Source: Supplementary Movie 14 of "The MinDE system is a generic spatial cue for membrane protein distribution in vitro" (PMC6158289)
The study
The authors put purified proteins on a flat artificial lipid membrane on glass, with no cells. MinD (a membrane-binding ATPase) and MinE (its activator) were already known to self-organise into moving patterns on such membranes when given ATP. The authors test whether this affects unrelated membrane-bound molecules.

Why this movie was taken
To compare two model proteins. Left pair: EGFP-MinD (green) and mCh-MTS(BsD) (magenta), mCherry with a B. subtilis MinD membrane-targeting helix, which can attach to and detach from the membrane. Right pair, a separate experiment: EGFP-MinD (green) and Alexa647-streptavidin (cyan), anchored to biotinylated lipids, so it can diffuse sideways but hardly detach. Streptavidin can also form crystals on the membrane. MinD and MinE are 1 µM each, with 30% of MinD labelled; mCh-MTS(BsD) is 1 µM. Brightness reports each labelled protein. Drawings above show the components. Confocal; scale bars 50 µm. The pairs have separate clocks: 0 to 296 s (left, about 4 s per frame) and 0 to 407 s (right, about 5.5 s per frame).

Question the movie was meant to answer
How is each model protein distributed on the membrane relative to MinD over time, and do the two behave alike?

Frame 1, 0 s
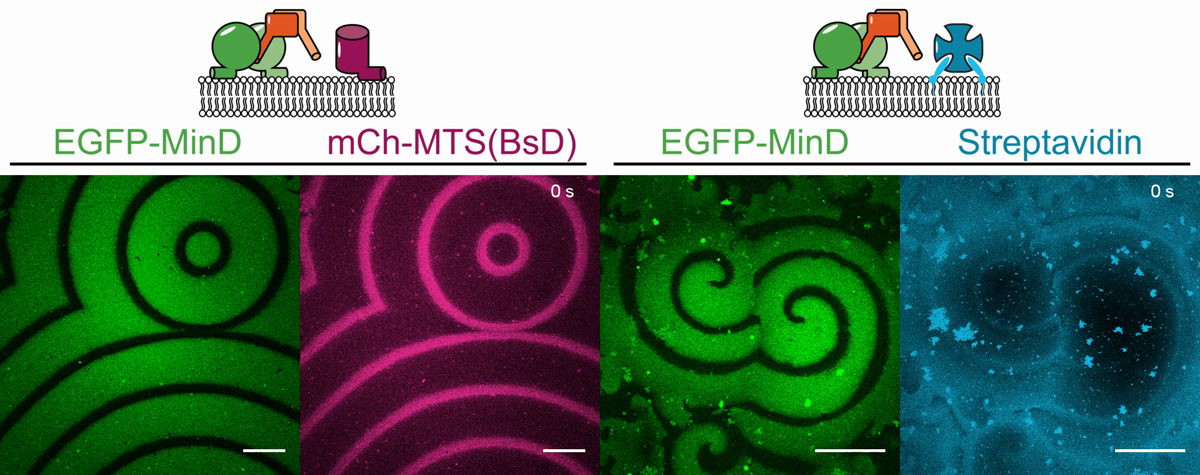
MinD with ATP dimerises and grips the lipid bilayer through amphipathic helices, recruiting more MinD and MinE. MinE then triggers ATP hydrolysis, and MinD falls off, exchanges nucleotide in solution and rebinds. This cycle is known to produce travelling waves; the experiment asks whether they also redistribute membrane proteins with no known specific binding to MinDE.

Both reactions are already patterned at clock zero. On the left, MinD covers the membrane in broad bands around a target centre and in neighbouring arcs, separated by narrow MinD-poor gaps. mCh-MTS(BsD) is the near-perfect complement, concentrated in those gaps and sparse under MinD. Because its helix attaches reversibly, it could reach the gaps by rebinding from solution as well as by sideways diffusion.

On the right, MinD forms a pair of touching spirals. Lipid-anchored streptavidin does not simply mirror each arm: it is strongly depleted across the spiral cores, over a region wider than a single MinD band, and more abundant around them. Since it hardly detaches, this probably reflects net lateral displacement by waves that passed before recording began. Its bright angular clumps are probably crystals or aggregates. One frame cannot show wave direction or whether the depletion is still growing.

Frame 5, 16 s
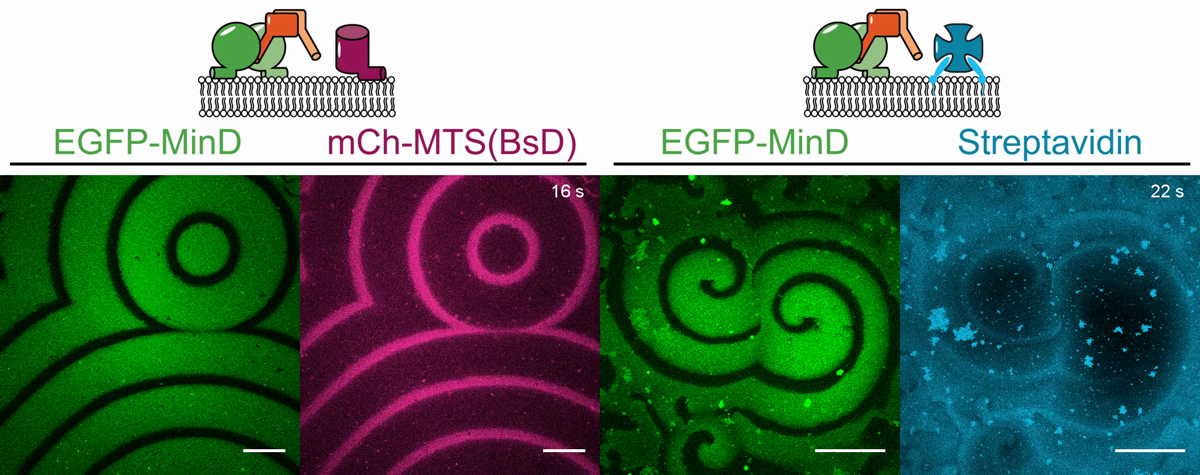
On the left, two wave sources run into each other. The target's outer ring and the arc spreading toward it touch from the start; their MinD-poor gaps merge into one strip that narrows over about 12 s, and by 16 s MinD has regained more than half its level at the contact. mCh-MTS(BsD) shows no clear build-up as the two lines become one, and is already fading there. The MinDE cycle runs as outward-travelling waves: the innermost MinD-poor ring moves out by about 11 µm in 16 s, and mCh-MTS(BsD) stays in this moving gap while the membrane left behind loses it again. It therefore probably re-equilibrates with each cycle, helped by detachment and rebinding, as MinD takes up and then releases membrane space.

In the right experiment the two spirals rotate in opposite senses, pushing their arms outward. Streptavidin's deep depletion at both cores persists as MinD-poor gaps sweep through, with only faint ridges roughly along the arms. That fits an anchored protein that cannot refill from solution and must diffuse back. Its angular clumps stay put, supporting the idea of crystals or aggregates too large or immobile to be carried. Any growth of the depletion is too slight to judge over 22 s.

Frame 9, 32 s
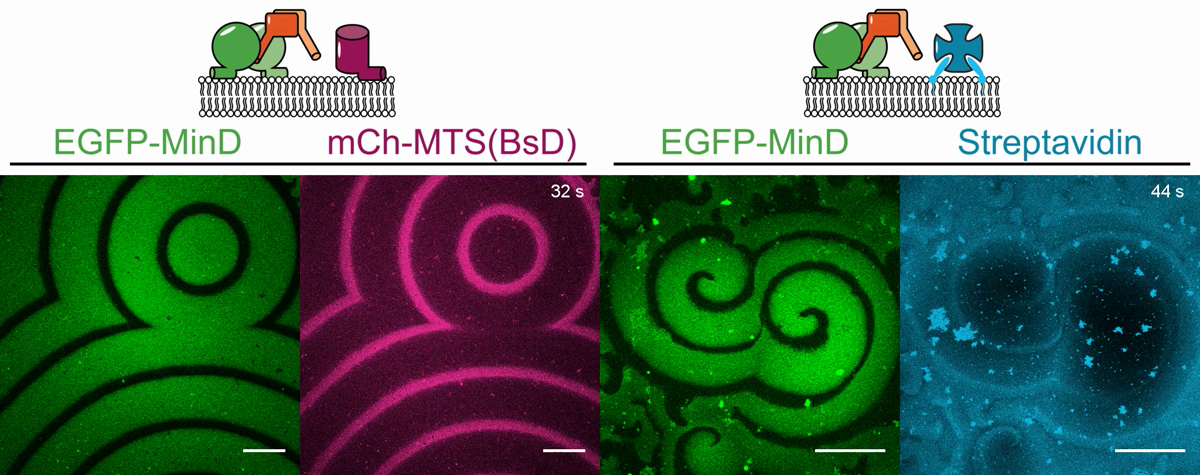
On the left, the first annihilation finishes, showing how quickly mCh-MTS(BsD) follows MinD occupancy. MinD completes its refilling of the strip where ring and arc met, and within about 4 s mCh-MTS(BsD) falls there to a faint haze, leaving two cusps that are more than 100 µm apart by 32 s. The innermost ring meanwhile moves out by another 10 µm or so with its mCh-MTS(BsD) intact. Detachment probably clears the protein from the closing gap, though sideways escape could contribute.

On the right, both spiral tips turn roughly a quarter to a third of a revolution, yet streptavidin's broad depletion stays put. A faint streptavidin ridge marks the seam where the two sets of outgoing waves meet, as expected if successive waves push anchored protein outward from both cores. MinD is brightest within the more depleted core and dimmer and patchier outside, suggesting that dense streptavidin limits MinD's membrane space, although causation could run both ways.

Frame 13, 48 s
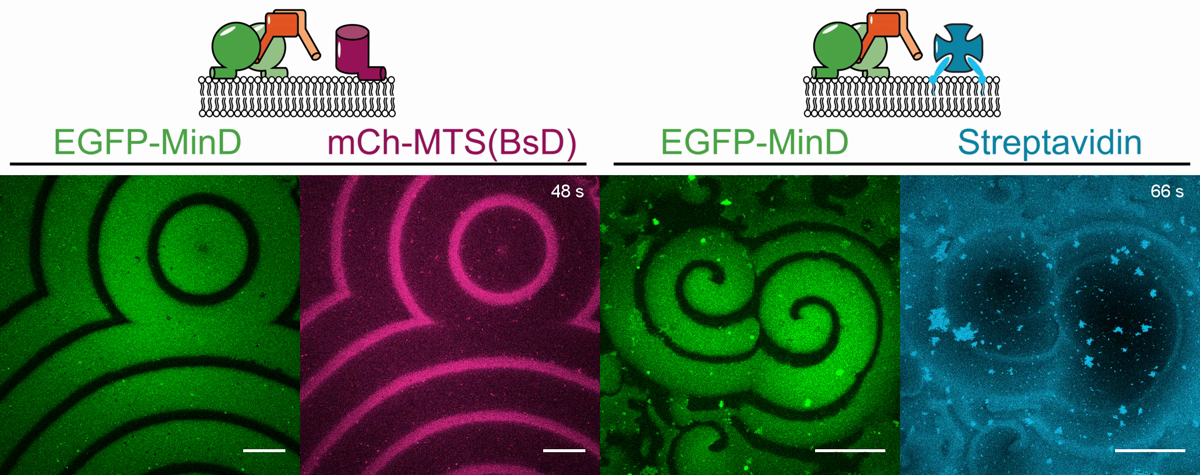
On the left, the target centre is probably starting its next cycle: MinE-stimulated hydrolysis has apparently begun releasing MinD there, since a small dim spot opens within the continuous MinD disc. A faint mCh-MTS(BsD) spot appears at the same place over the last few seconds, well separated from the existing ring, which has moved out by another 10 µm or so. Rebinding from solution explains this readily, although residual protein on nearby membrane could also diffuse in. The cusps left by the collision keep sliding apart.

On the right, the spirals turn roughly another quarter revolution in opposite senses, and their inner MinD-poor arms meet and join at the seam between the cores. Streptavidin now shows a clearer faint ridge inside the more depleted core's rim, roughly following the MinD-poor arm. Anchored protein therefore probably shifts locally with each passing wave, but this ripple is small against the lasting depletion, whose further growth remains unproven.

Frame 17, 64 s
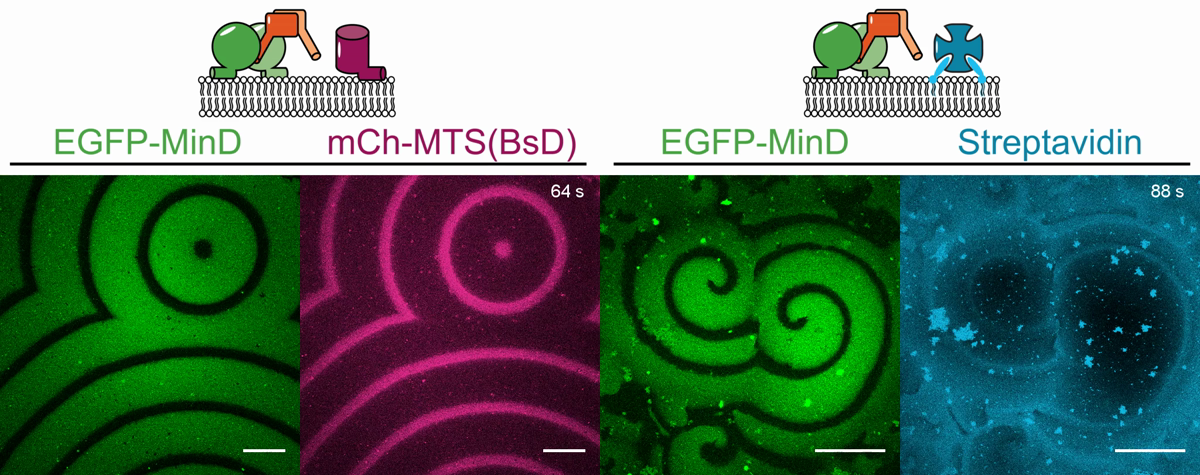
On the left, the target centre has clearly begun a new cycle, confirming the earlier tentative reading: the dim spot deepens steadily into a MinD-poor hole nearly 20 µm wide, while mCh-MTS(BsD) brightens there in step. The nearest bright ring is about 50 µm away and moving outward, too far for membrane diffusion to supply the spot in 16 s. Rebinding from solution therefore probably supplies most of it, though protein remaining under nearby MinD could add some.

On the right, the spirals turn about another quarter revolution, and the MinD-poor arms that had met at the seam are parting: MinD fills the contact, leaving ends that slide apart, the same annihilation as on the left. Streptavidin does not refill either core. The faint ridge inside the more depleted core appears to have moved out toward the rim and seam, where the depletion edge now looks straighter and sharper. This fits small outward displacement by each wave, but one such shift does not prove net growth.

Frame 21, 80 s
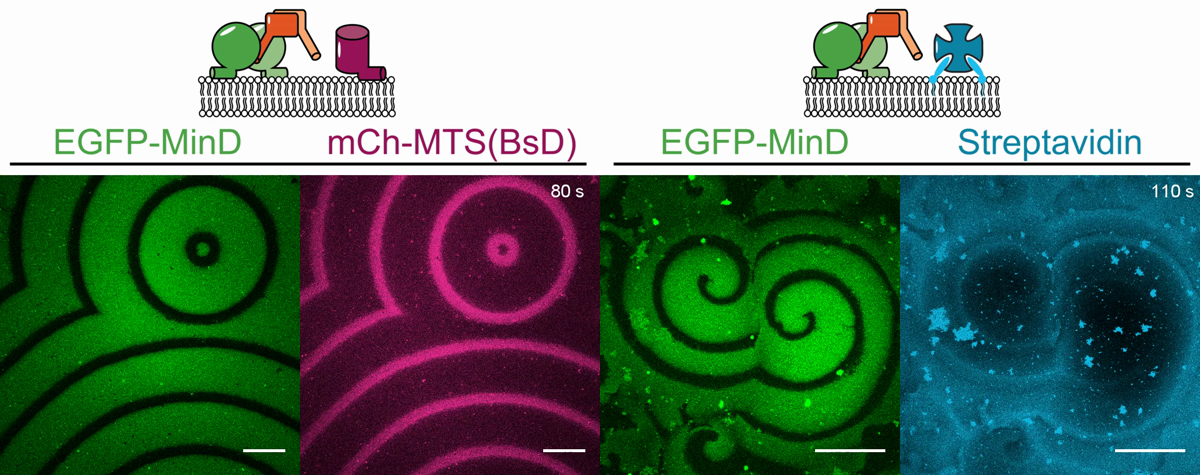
On the left, MinD rebinds at the target centre and turns the hole into a new wave. The MinD-poor spot first widens, with mCh-MTS(BsD) filling it; MinD then reappears in the middle and mCh-MTS(BsD) becomes a ring roughly 40 µm across, its hollow appearing within about 4 s and deepening over the next 4 s. MinD probably returns there first because that patch released it earliest and MinE has since thinned out. mCh-MTS(BsD) has thus gained and lost this site within about half a minute, as reversible binding predicts, though over these few micrometres sideways escape into its own ring could help. The older ring and the arc facing it now nearly touch.

On the right, the spirals turn about another quarter, more than a full revolution since clock zero by the running estimates. Streptavidin's cores still do not refill; a faint ridge again follows the MinD-poor arm inside the more depleted core, so the ripple recurs with the wave. Any widening remains unclear.

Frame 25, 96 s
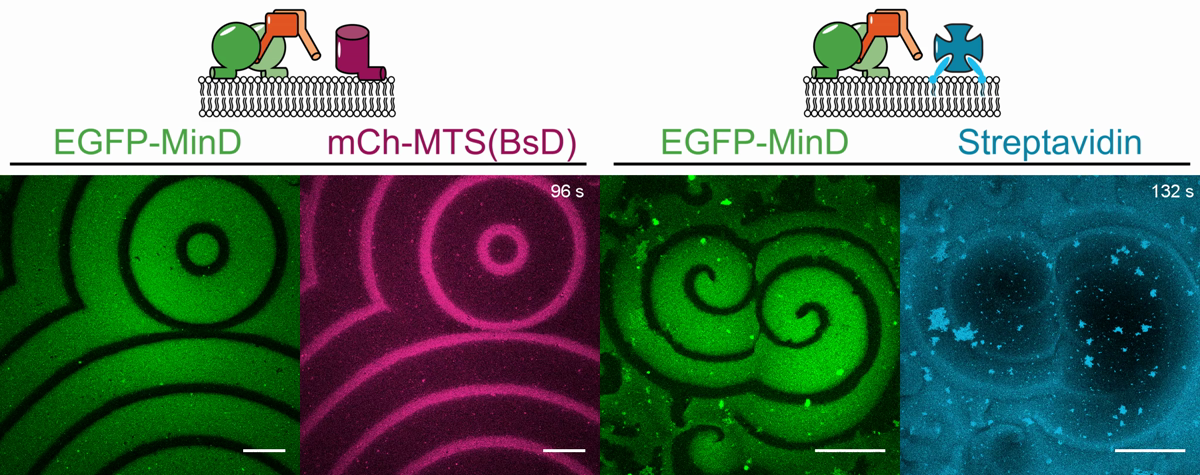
On the left, the new wave at the target centre travels outward with a steady shape. MinD's leading and trailing edges both advance about 11 µm in 16 s, so the MinD-poor ring grows to about 60 µm across while staying roughly 13 µm wide. mCh-MTS(BsD) fills it without dimming, although the ring's area about doubles. The bound amount must therefore rise, which simply pushing the original molecules outward cannot explain. Rebinding from solution probably supplies much of it, with some residual protein perhaps swept up from membrane ahead. The older ring and the facing arc have now come into contact, squeezing out the MinD between them; both mCh-MTS(BsD) lines are still bright there.

On the right, the spirals keep rotating, but streptavidin's two depletions hardly change beyond faint ridges that shift with the arms. A weaker streptavidin dip also lies over a small third MinD spiral below them, supporting the link between wave centres and depletion.

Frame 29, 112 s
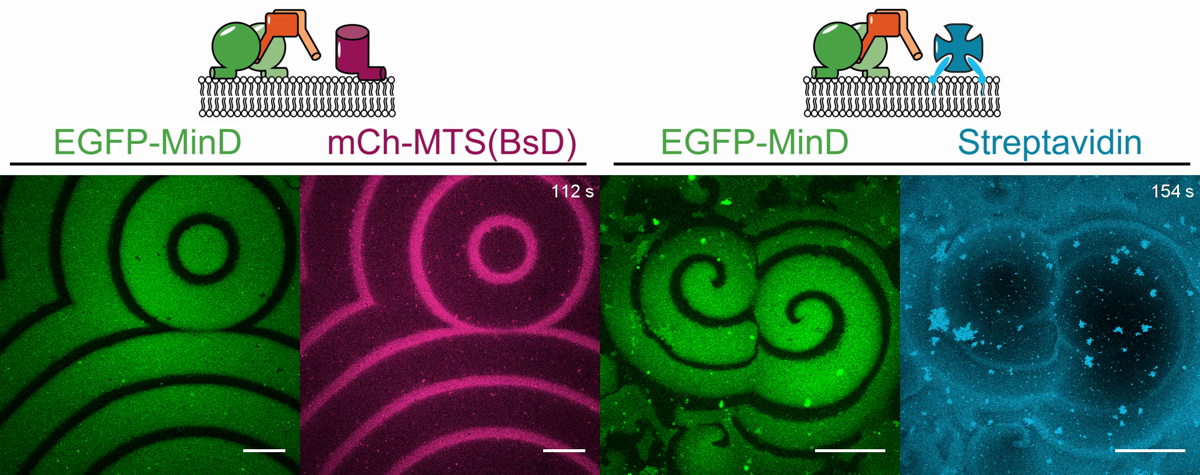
On the left, a second annihilation begins as the older ring and the facing arc merge where they touch. MinD closes in from both sides and their two MinD-poor gaps collapse into one narrow strip. mCh-MTS(BsD) collapses there into a single line, with no brightness increase to account for two lines' worth of protein, so part of it has probably detached, though escape along the line is possible. The newer ring grows to about 80 µm across, still bright, and its centre remains MinD-covered, with no new cycle yet.

On the right, the spirals turn roughly another quarter and their arm contact slides along the seam. The inner arms advance at about 0.4 µm/s, a little over half the left rings' speed; dense anchored protein might contribute, but these are separate preparations. A thin MinD-poor line persists on the seam beside the streptavidin ridge, possibly because packed streptavidin slows MinD's rebinding there. The depleted cores still do not refill.

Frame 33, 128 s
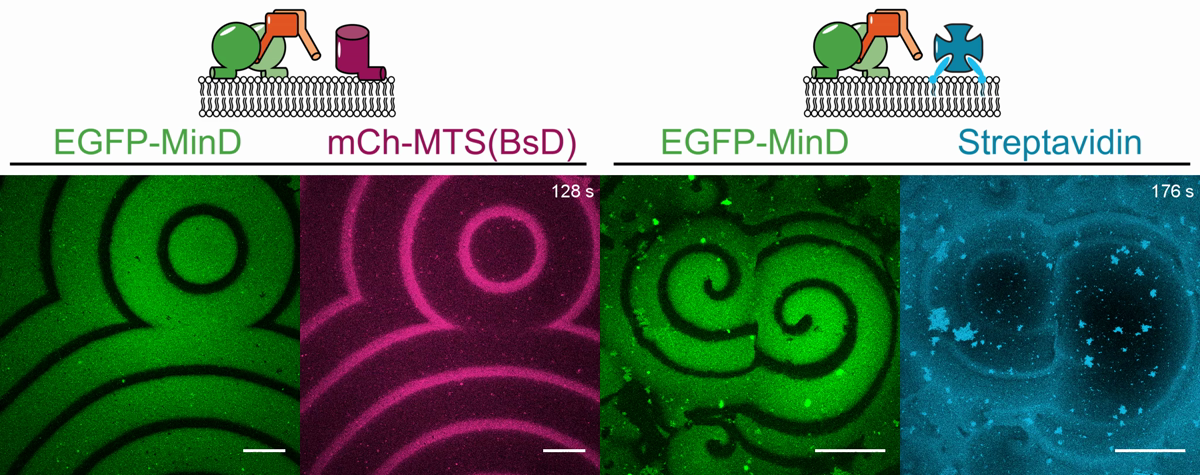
On the left, the second annihilation finishes. MinD closes the shared strip where ring and arc met, and mCh-MTS(BsD) fades there to a faint background, leaving two cusps about 110 µm apart. These cusps separate several times faster than the rings travel (still about 0.7 µm/s), as expected when two nearly parallel wavefronts cancel. No protein has to move along the line, and membrane diffusion could hardly clear so long a stretch in 16 s, so the escape along it suggested earlier looks minor. Detachment probably dominates, with some sideways spreading under MinD. The newest ring reaches about 105 µm across, still filled with mCh-MTS(BsD), while its centre stays MinD-covered.

On the right, both spirals turn roughly another quarter, and their arms remain linked by the thin MinD-poor line on the seam. Faint streptavidin ridges shift with the arms, but neither core refills. The anchored protein thus keeps a lasting pattern over many wave passages, whereas mCh-MTS(BsD) resets with each one.

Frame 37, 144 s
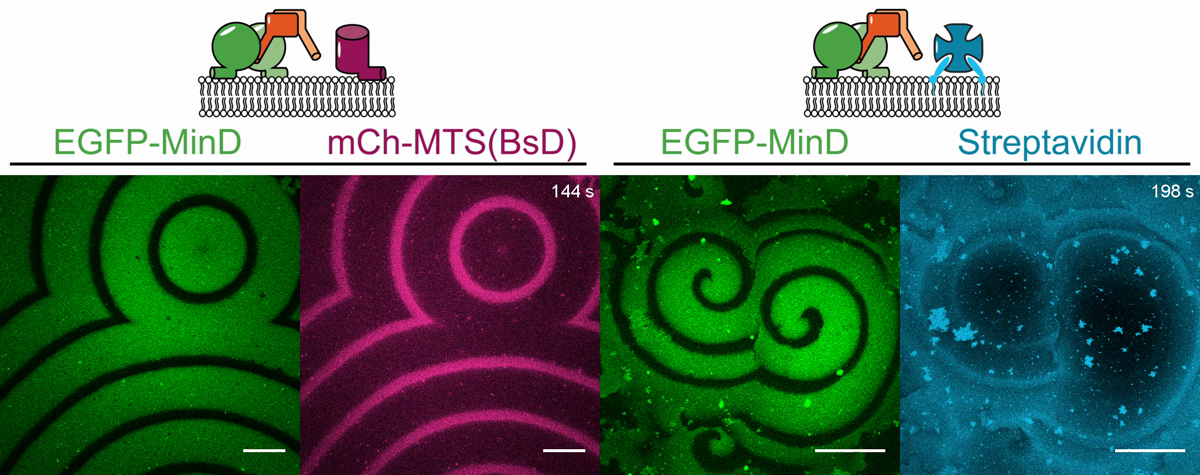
On the left, the target centre is starting its next cycle. MinD begins to thin at the same point as before, and a faint mCh-MTS(BsD) spot appears there in the last few seconds. The previous spot was slightly more advanced at 48 s, so one cycle takes a little over 96 s. Rings moving at about 0.7 µm/s would then be spaced almost 70 µm apart, as seen, so the centre probably sets their spacing. The nearest ring is now about 125 µm across, which again places the new spot about 50 µm from concentrated mCh-MTS(BsD). Rebinding from solution remains the likelier main source, with residual protein under nearby MinD contributing. The cusps keep sliding apart.

On the right, the spirals keep turning, and their inner MinD-poor arms approach each other across the seam, close to another encounter. Streptavidin shows only weak ridges that shift with the arms. Neither core refills. Averaged over a whole rotation, the less depleted core has in fact lost a few per cent more streptavidin since the first rotation, and so has the side of the other core that faces the seam, while the membrane around them has not. Outward displacement therefore still slightly exceeds back-diffusion there.

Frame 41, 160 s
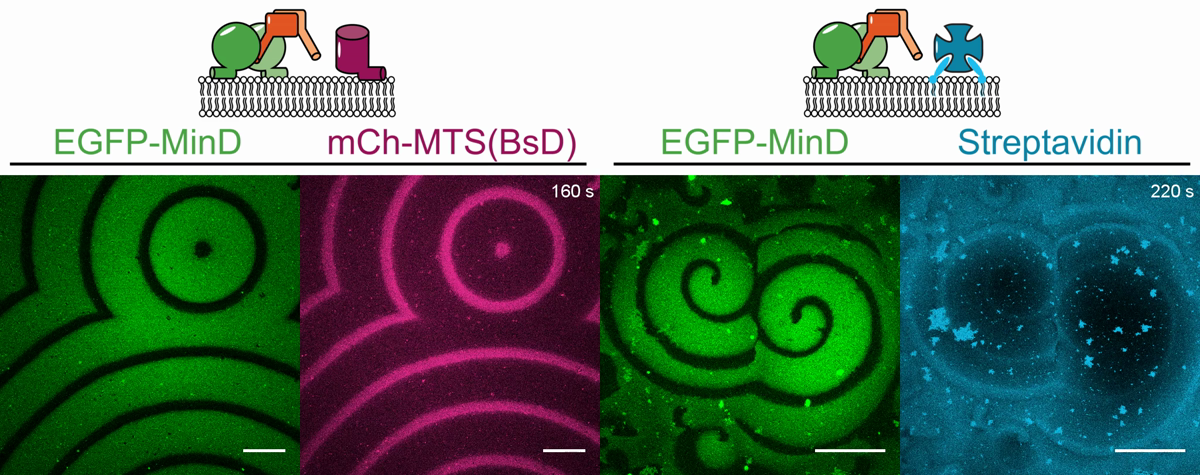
On the left, the target centre's new cycle takes hold at the same point as the last one. The MinD-poor spot deepens over successive frames into a hole nearly 20 µm wide, and mCh-MTS(BsD) brightens there in step. The hole had this size at 64 s too, so the period of a little over 96 s is holding, which suggests a stable local pacemaker. The nearest ring moves out to about 150 µm across and further from the spot, so rebinding from solution remains the likelier main supply. That ring and the arc facing it are closing at about twice the single-wave speed and have not yet met.

On the right, both spirals turn roughly another quarter and their inner MinD-poor arms meet at the seam. Streptavidin's faint ridge in the less depleted core becomes harder to separate from the rim as the arm reaches it, consistent with a small outward shift. Both cores stay depleted even where MinD has left, unlike the spot on the left, which fills within seconds. Any deepening is only a few per cent per rotation, far too slow to see as one arm passes.

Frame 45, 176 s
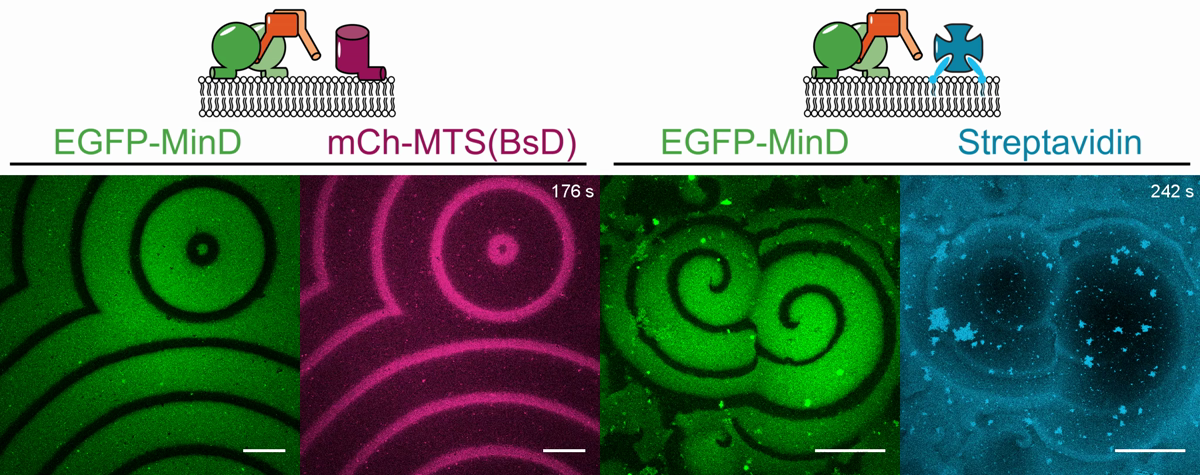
On the left, the target centre completes the same step as at 80 s: MinD rebinds inside its own hole and turns it into a new ring, again about 40 µm across. MinD's return comes about 98 s after the last one, so the same period holds for ring formation. MinD regains half its central level about 2–3 s before mCh-MTS(BsD) loses half of its own, but mCh-MTS(BsD) also trailed MinD's release there by 3–4 s. It thus follows MinD in both directions; returning MinD may drive it off, but recording the two channels one after the other could add a similar delay. The previous ring reaches roughly 175 µm across with its mCh-MTS(BsD) still bright. The MinD band between it and the facing arc shrinks to about 20 µm, so another collision is approaching.

On the right, the spirals turn up to another quarter. MinD closes the upper part of the inner arms' contact, while the arms slide along the seam, still linked by its thin MinD-poor line. Streptavidin's faint ridge reappears along the arm in the less depleted core, but both cores stay depleted: the ripple passes, the depletion remains.

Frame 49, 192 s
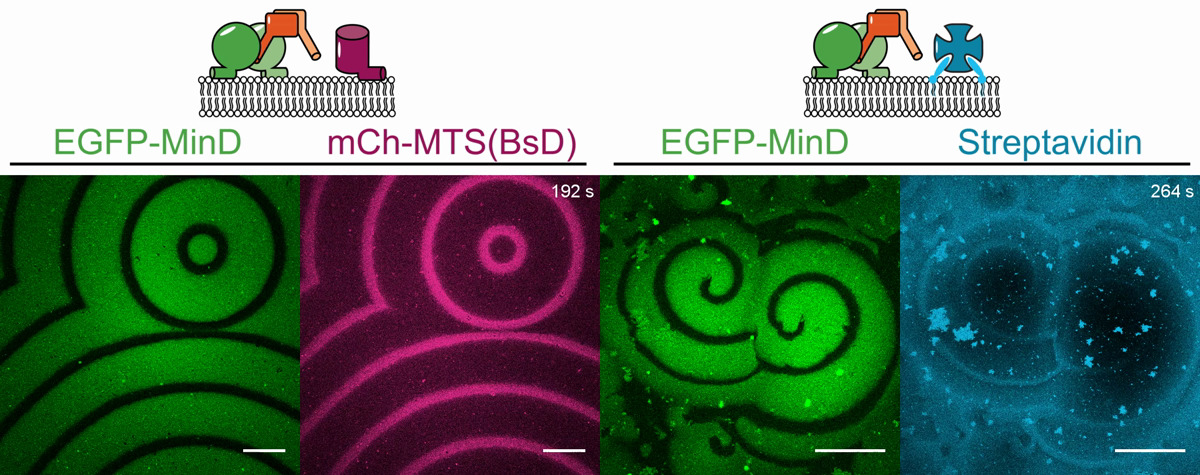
On the left, the two wave sources again drive their fronts together. The MinD band between the older ring (now about 190 µm across) and the facing arc shrinks from roughly 20 µm to a thin line, so closure runs at nearly twice the single-wave speed. A comparable contact occurred at 96 s, suggesting that both sources keep nearly the same period. Both mCh-MTS(BsD) lines remain bright, without visible pile-up in front of the collision. The newest ring reaches about 60 µm across, still filled, repeating the previous cycle.

On the right, the spirals turn roughly another quarter, still joined through the MinD-poor seam line. Small notches roughen the arm in the more depleted core, apparently near stationary streptavidin clumps, so crystals or aggregates may locally hinder MinD binding. Streptavidin's faint ridge around the less depleted core again follows the arm, but neither core refills. The anchored protein still responds weakly to each wave while keeping its accumulated pattern.

